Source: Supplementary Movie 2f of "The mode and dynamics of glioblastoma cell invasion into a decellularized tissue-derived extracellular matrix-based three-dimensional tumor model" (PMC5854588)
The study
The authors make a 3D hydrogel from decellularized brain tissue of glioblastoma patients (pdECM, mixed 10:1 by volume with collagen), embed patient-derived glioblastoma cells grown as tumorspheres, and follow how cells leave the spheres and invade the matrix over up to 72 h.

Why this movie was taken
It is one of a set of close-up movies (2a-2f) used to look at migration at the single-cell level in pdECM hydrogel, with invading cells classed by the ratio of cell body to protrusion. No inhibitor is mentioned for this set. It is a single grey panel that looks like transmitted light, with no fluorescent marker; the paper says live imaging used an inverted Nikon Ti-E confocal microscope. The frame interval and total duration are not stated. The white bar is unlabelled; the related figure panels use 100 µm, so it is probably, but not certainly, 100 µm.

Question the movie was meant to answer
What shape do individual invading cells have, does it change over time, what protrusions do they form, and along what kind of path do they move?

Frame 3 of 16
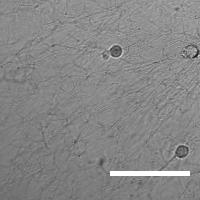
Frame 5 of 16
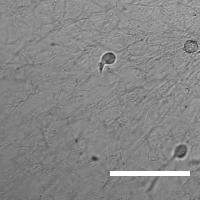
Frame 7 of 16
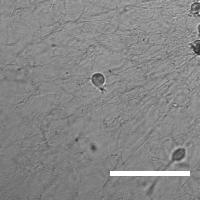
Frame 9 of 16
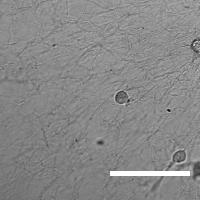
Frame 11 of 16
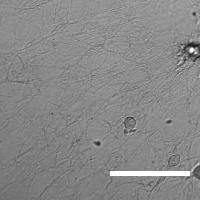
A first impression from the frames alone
Front shape predicts the next move: single narrow fronts are followed, broad or multiple fronts precede a stall or veer. Seen: after one narrow or compact front (frames 2, 3, 5, 10, 12), the body's next position lies near or a little past the old tip. After several bumps (4), a dark crescent (8), a two-lobed front (11) or many spikes (15), the body stalls (4 to 5, 15 to 16) or moves well off the front's centre (8 to 9, 11 to 12). Frame 13 is a partial exception, with a forked front that is followed. Inference: one front wins traction quickly, while competing fronts split actin and adhesion until one is chosen. Front geometry could then be an early readout of a coming turn. The sample is one cell and about ten steps, so this is a hypothesis.

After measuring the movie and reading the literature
Cells follow their front; forked fronts predict little
In three rounded brain tumour cells the body went within 45 degrees of the way its front pointed in 28 of 33 steps, often along one branch of a forked front, but forked fronts were not followed by detectably more stalling or turning than single fronts.

The proposed rule was that a single narrow front is followed, while broad or multiple fronts precede a stall or veer. The test it most needs went against it. In Movie 2f, steps were not detectably shorter after multiple fronts (13 against 17 pixels, p=0.61), and the turn from the previous heading was the same (38 against 35 degrees, p=1.0). Only one of six multiple fronts preceded a true stall. Scoring was by hand and not blind.

The shapes themselves are real: single tips, several bumps, a crescent in frame 8, two lobes in frame 11. Drift is about one pixel per frame. The first half of the observation holds in this cell: all nine narrow fronts were followed within 29 degrees. The step after five multiple fronts lay further from the centre of the front (35 against 13 degrees, p=0.004), and no single frame carries that result.

Two other rounded cells, in 2d and 2e, did not repeat the contrast in step, stall, angle or turn. Across the three cells, 28 of 33 steps went within 45 degrees of the front. This beat shuffled fronts in 2f and 2e, not in 2d (p=0.19).

What forked fronts do is simpler than a stall. In 15 of 15 moving steps the cell went nearer one lobe than the midline, where 11.7 were expected under a null whose width I chose (p=0.02). Following one arm takes a cell off the midline, which looks like a veer. Frame 8 is an exception in size: the cell passed 30 degrees outside its nearest lobe.

Other results weaken even this. The tip was not significantly closer to the next step than the previous heading was. The side of the front matched the side of the next turn in 21 of 27 steps, but mostly through 2e; 2f alone gave 9 of 13. Elongated cells with one long process crept, and a rounded 2d cell with a narrow front reversed slightly. A modest effect of front number is not excluded.

Cause is untested: no actin, adhesion or traction is visible, and one plane cannot separate a fork from a tilted sheet.

The paper already says that protrusion direction sets invasion direction and that more protrusions randomise it. Its Figure 5B appears to show this cell, without a frame-by-frame test; Figures 3, 4 and 7 add none. Related results are published, including in glioma cells. Only a small description remains new.

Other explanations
1. Multiple fronts truly delay or redirect (about 15%). For: stalls after 2f frame 4, 2e frames 11 and 14; 3/18 multiple v 1/15 narrow; pooled centre error 21 v 12 deg, p=0.047 (driven by 2f). Against: pooled step p=0.76, turn p=0.58; multiple fronts before big steps (2d frame 3, 26 px; 2e frame 8, 25 px; 2f frame 13, 24 px). 33 steps cannot exclude a modest effect.
2. Projection: a broad or crescent front is one sheet seen at another angle. For: single focal plane; PMC5614560 says lamellar pseudopods look amorphous in ordinary imaging. Needs 3D imaging; not excluded.
3. Selection and coarse sampling: classes made after seeing outcomes; 5 of 15 frames left out by the reader. In most 2f frames the step is 1.2-2.3 times the protrusion reach, so a new front may have formed between frames. Needs shorter intervals; cannot be run.
4. A narrow front gives quick traction. Against: second 2f cell with one long process moves only 13.6 px net over frames 2-10; 2c middle cell frames 4-7 moves 2-5 px; rounded 2d cell, frame 6, reverses 4 px. The first two are elongated, so they limit the rule.
5. Persistence: tip error 22 v previous heading 38 deg in 2f (p=0.31), 12 v 17 deg in 2d+2e (p=0.22). Not excluded on magnitude; the side test (21/27) speaks against persistence alone, mainly through 2e.

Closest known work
Nearest overall: the source PMC5854588 (opened), which states that protrusion direction sets invasion direction and that more protrusions randomise it; it compares cell classes rather than successive frames.
Nearest other: PMC13606977 (opened at passages): patient-derived glioblastoma cells on coated glass, protrusion number, turning angle and speed measured; modelled force alignment correlates with speed (0.4-0.6) and only weakly with turning (-0.3 to -0.1). Differs: 2D, mostly modelled.
PMC12757058 (opened at passages): competing, winning and losing arms; more arms lower polarity. Differs: macrophages/endothelial cells on networks.
PMC5614560 (opened at passages): HL-60 in collagen, number and size of pseudopods rise at direction changes. Differs: cell type, light-sheet.
PMC6726366 (opened at passages): next direction predicted from one image, protrusions as features, U373 included. Differs: front number not the predictor in passages read.
PMC2668753: search opening only, ordered pseudopods in Dictyostelium.
Left as new: only the per-step description in three rounded glioblastoma cells in brain-derived matrix; no new principle.

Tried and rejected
Automatic ring-profile scoring: nothing significant in 2f. In 2d+2e width correlated with angle error (rho 0.50, p=0.04), which favours the reader, but widths of 200-360 deg in most frames indicate saturation, so I did not rely on it; step v width there was rho 0.03. It saw no front in the top 2c cell, frames 2-8, so that cell was dropped. My earlier idea that steps lie off the midline by half the fork angle fits only loosely (2f frame 8: 65 v 35 deg; frame 14: 30 v 13). Drift as the cause of steps: rejected. Whole-field drift was less consistent, probably biased by cells; two scripts failed. Needed but not possible: blind scoring, shorter intervals, 3D, actin and adhesion markers. Tests treat successive steps as independent, uncorrected for multiple testing; p values are descriptive.

